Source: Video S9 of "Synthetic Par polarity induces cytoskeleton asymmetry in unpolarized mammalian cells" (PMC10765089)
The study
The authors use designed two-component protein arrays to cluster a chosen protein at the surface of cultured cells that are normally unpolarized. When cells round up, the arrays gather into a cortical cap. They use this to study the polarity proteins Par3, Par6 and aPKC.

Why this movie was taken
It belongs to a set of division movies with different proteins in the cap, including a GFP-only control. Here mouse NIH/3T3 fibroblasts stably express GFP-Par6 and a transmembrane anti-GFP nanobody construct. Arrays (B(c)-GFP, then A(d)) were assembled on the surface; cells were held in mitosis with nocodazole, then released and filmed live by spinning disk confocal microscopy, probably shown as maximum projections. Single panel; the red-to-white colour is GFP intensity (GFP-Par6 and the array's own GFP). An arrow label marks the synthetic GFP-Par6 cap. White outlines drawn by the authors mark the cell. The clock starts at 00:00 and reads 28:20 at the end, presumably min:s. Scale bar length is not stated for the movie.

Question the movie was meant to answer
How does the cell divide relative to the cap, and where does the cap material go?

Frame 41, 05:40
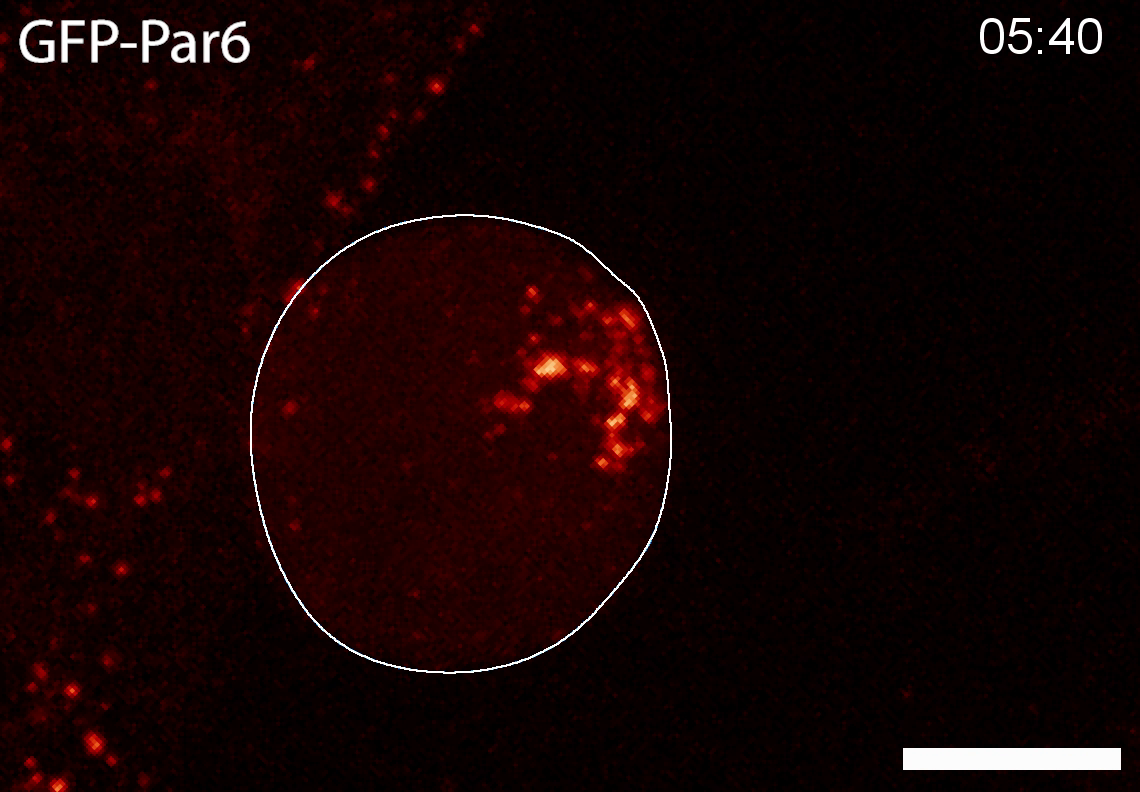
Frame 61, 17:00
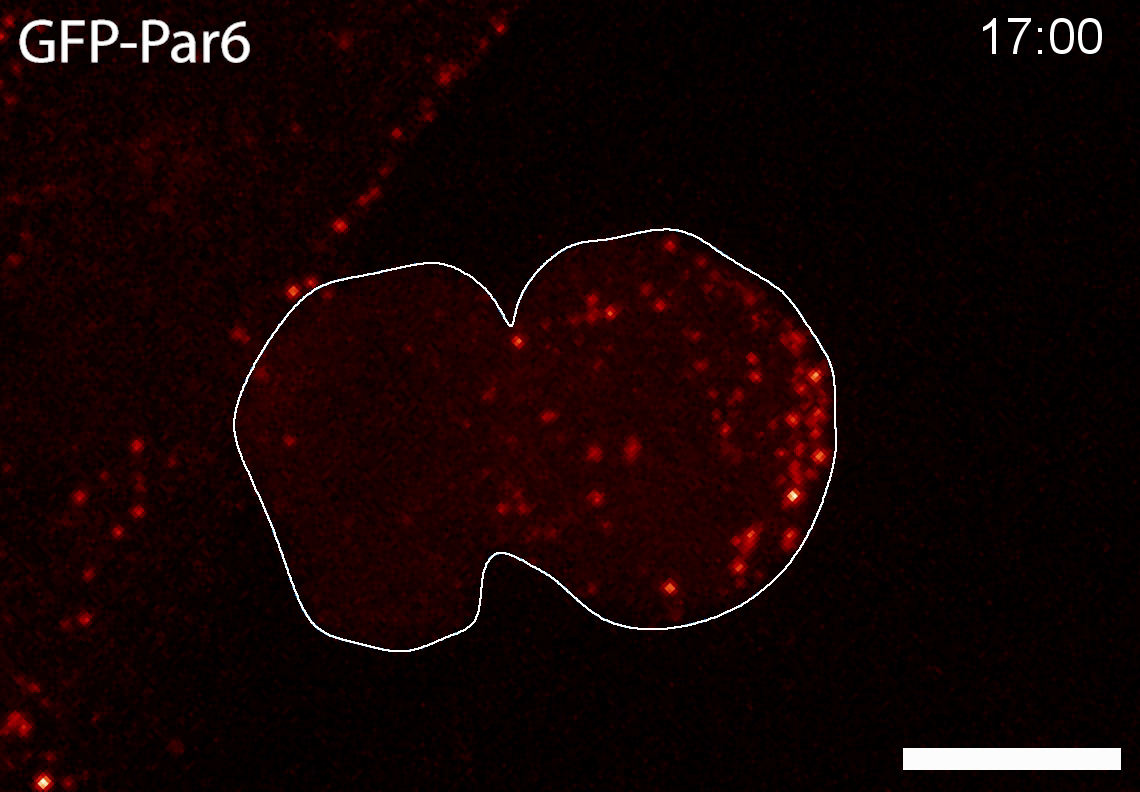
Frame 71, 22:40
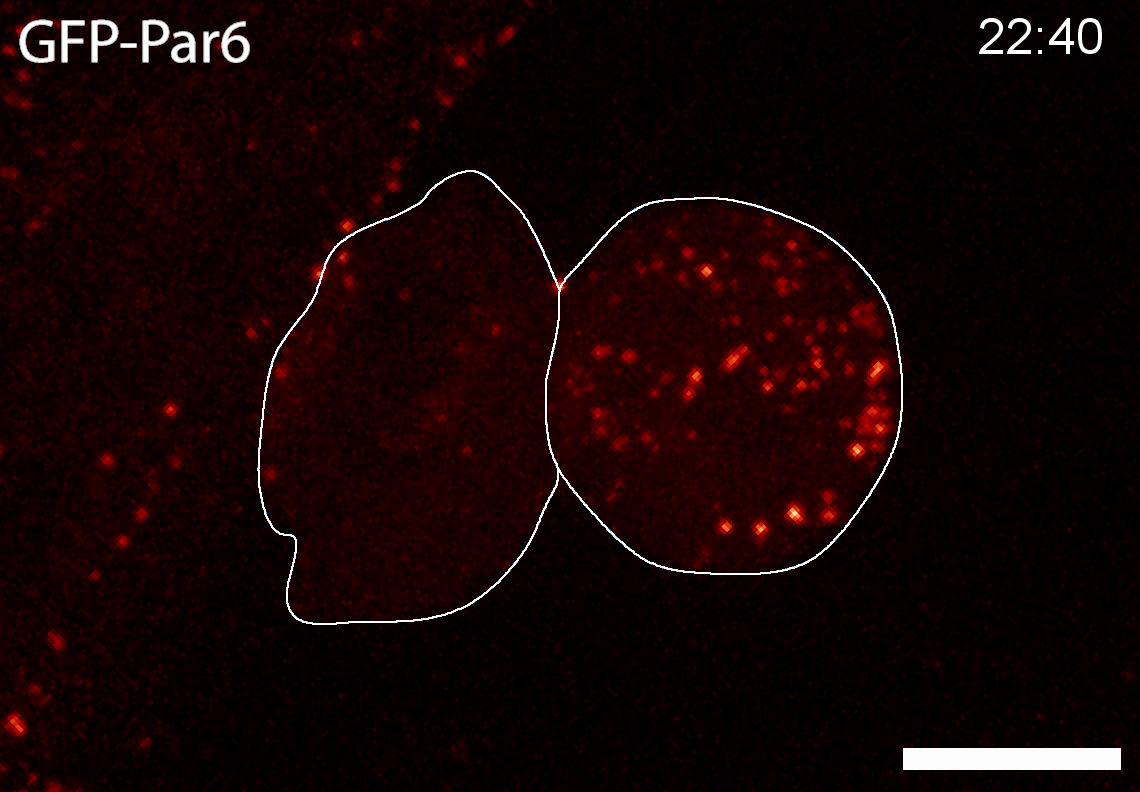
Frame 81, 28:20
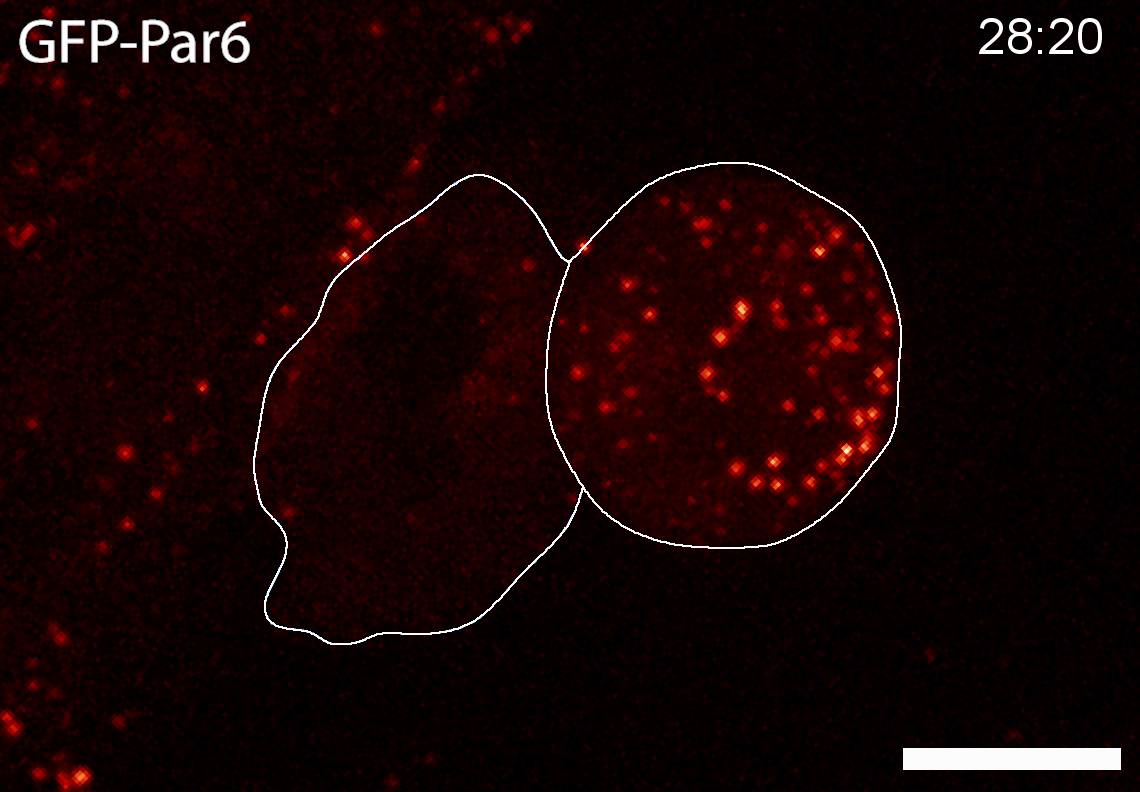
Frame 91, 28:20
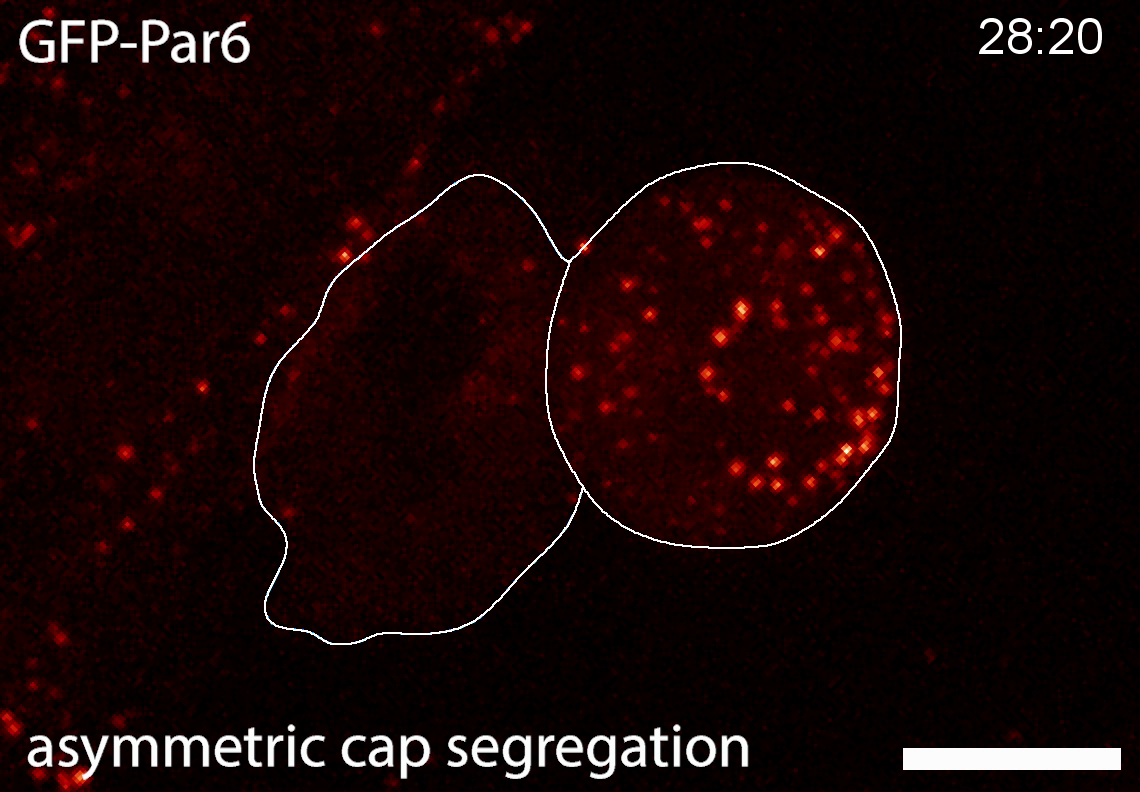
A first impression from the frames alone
The cell elongates almost entirely at the capped pole. Seen: between 11:20 and 17:00 the bare pole stays nearly where it was while the capped pole moves far outward, and the difference persists at 22:40. The lobe carrying the cap also has the larger outline while the furrow is still open. Known: in fly neuroblasts the cortex on the Par-complex side clears myosin and expands earlier than the other side, and that side becomes the larger daughter. Inference: clustered Par6, perhaps through aPKC, may locally soften the polar cortex, so that the synthetic cap biases cortical mechanics as well as spindle orientation. The main alternative is that neighbours or adhesion on the bare side block or anchor that pole. The notes mention the displacement but do not link it to cortical relaxation.

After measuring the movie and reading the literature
Dividing cell shifts toward its Par6-capped side
In the one Par6-capped cell shown, the capped end moves far outward during division while the opposite end, lying against a neighbour, stays put, but the cause is untested, the size difference between the halves does not last, and a control cell with no cap at either end also lengthens unevenly.

What cannot be tested comes first. Softening of the cortex would need myosin, actin or tension at both poles, isolated Par6 cells, and a GFP-only cap at a pole. None is available, so cause is untested.

What is seen. In the one Par6 cell, between 11:20 and 17:00, a single imaging interval, the capped pole moves 166 px outward and the bare pole 5 px inward, for a metaphase length of 443 px. Uncertain background drift changes this to about 160-187 px and +2 to -26 px. The capped edge agrees with the cytosolic GFP edge; the same test failed at the bare edge. The observation is real.

What it is not. At 17:00 the arms from the furrow are similar (316 and 286 px), so the furrow and cell body have shifted toward the cap. The capped lobe is briefly larger (area ratio 1.18), then smaller (0.95, 0.77) as the bare daughter spreads.

Other movies. Three of four others with a polar cap agree in direction: Par3 (97 against 12 px), aPKC (111 against 21) and LGN (about 53-71 against 22). Kinase-dead aPKC is opposite (12 against 38). With Par6 this is 4 of 5 single cells, p = 0.19. The capped lobe is larger in only 1 of 3 others measured, and that one is kinase-dead. In the GFP control, where the cap lies at the furrow, the two uncapped poles moved 83 and 29 px.

Reading. The bare pole of the Par6 cell lies against a neighbour; being held there is the likeliest single cause, about 45%, and inferred. Against it, 3 of 3 cells without a visible neighbour at the bare pole also favoured the cap, and the faster pole of the GFP control is on the side with a spread cell. Spindle pulling through LGN is the next candidate; the kinase-dead cell does not fit it.

Source paper. Fig 4C appears to show this cell and plots only angle. Fig 6 and its text argue that full-length Par6 caps hold aPKC kinase low, against softening by aPKC in this construct.

Literature. The nearest opened paper, PMC5680339, already establishes early clearing of myosin on the polarity side and unequal sibling size in fly neuroblasts. What is left is an unexplained cap-ward shift in 4 of 5 single cells.

Verdict. Observation confirmed in 1 of 1 Par6 cell; cortical softening not supported. The authors' existing 25-77 cells per condition could settle whether the shift is real.

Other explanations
(1) Cap-side spindle pulling through Par3-Insc-LGN shifts spindle and furrow (about 25%). For: LGN cap, 1 cell, same sign (capped edge about 53-71 px by row, bare 22 px); the paper shows Par6 caps orient spindles through LGN (Fig 4J,K). Against: kinase-dead aPKC caps orient spindles as well as wild type, yet that 1 cell goes the other way (12 capped against 38 bare, then 24 against 67, then 64 against 112 px). Spindle position untested. (2) Par6/aPKC relaxes the polar cortex (about 8%). For: Par3 97 against 12 px, aPKC 111 against 21 px, opposite sign with kinase-dead. Against: full-length Par6 caps fail to make asymmetric central spindles, which the paper attributes to inhibition of aPKC (Fig 6D,E), yet the Par6 cell has the strongest bias; LGN gives the same sign; capped/bare lobe area is 0.89 (Par3), 0.94 (aPKC) and 1.13 (kinase-dead), the reverse of the prediction. Myosin, actin and tension untested. (3) Chance or choice of displayed cells (about 17%): 4 of 5 polar-cap cells agree, one-sided sign-test p = 0.19. (4) Drift, outline or general array effect on membrane (about 5%): drift and outline are too small; the paper reports changed Flipper-TR lifetime under caps, not tested here.

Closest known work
Nearest opened: PMC5680339 (search passages). In fly neuroblasts polarity-dependent myosin flow clears the apical cortex about 20 s after anaphase onset, before the basal side, and the clearing delay correlates with sibling size ratio. Same: movement favours the polarity-cap side. Different: there it is quantified in many cells with myosin imaged and a lasting size difference. What is left as new here is only a lab-frame shift toward a synthetic cap in 4 of 5 single mammalian cells, with no mechanism. PMC10765089 (source, opened). Abstracts only, not opened: PMC9928585 (branched actin sets unequal daughter size in fly SOPs), PMC8490981 (actomyosin lost from both poles in normal anaphase), PMC6959978 (telophase reorientation correlates with kept or lost basal contact).

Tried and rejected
Drift and drawn-outline artefacts (too small to explain the Par6 movement), though the bare-side edge test failed. Full drift correction of other movies failed or was weak: Par3 debris moved -6 px in x but also 21 px in y, so it may float; aPKC landmarks were lost; some GFP and kinase-dead patches returned near zero and two kinase-dead patches gave outliers of 16 and 94 px; LGN debris moved -7 px in x and may touch the cell. LGN was measured along x, not along the division axis, and its capped edge has a protrusion. Kinase-activity reading rejected because LGN agrees with it absent, lobe sizes go the wrong way, and full-length Par6 is argued to inhibit aPKC. Volume-of-revolution ratios for the Par6 cell (1.23, 0.88, 0.76) agree with the areas. Real daughter volume was not attempted: projections do not sum signal.

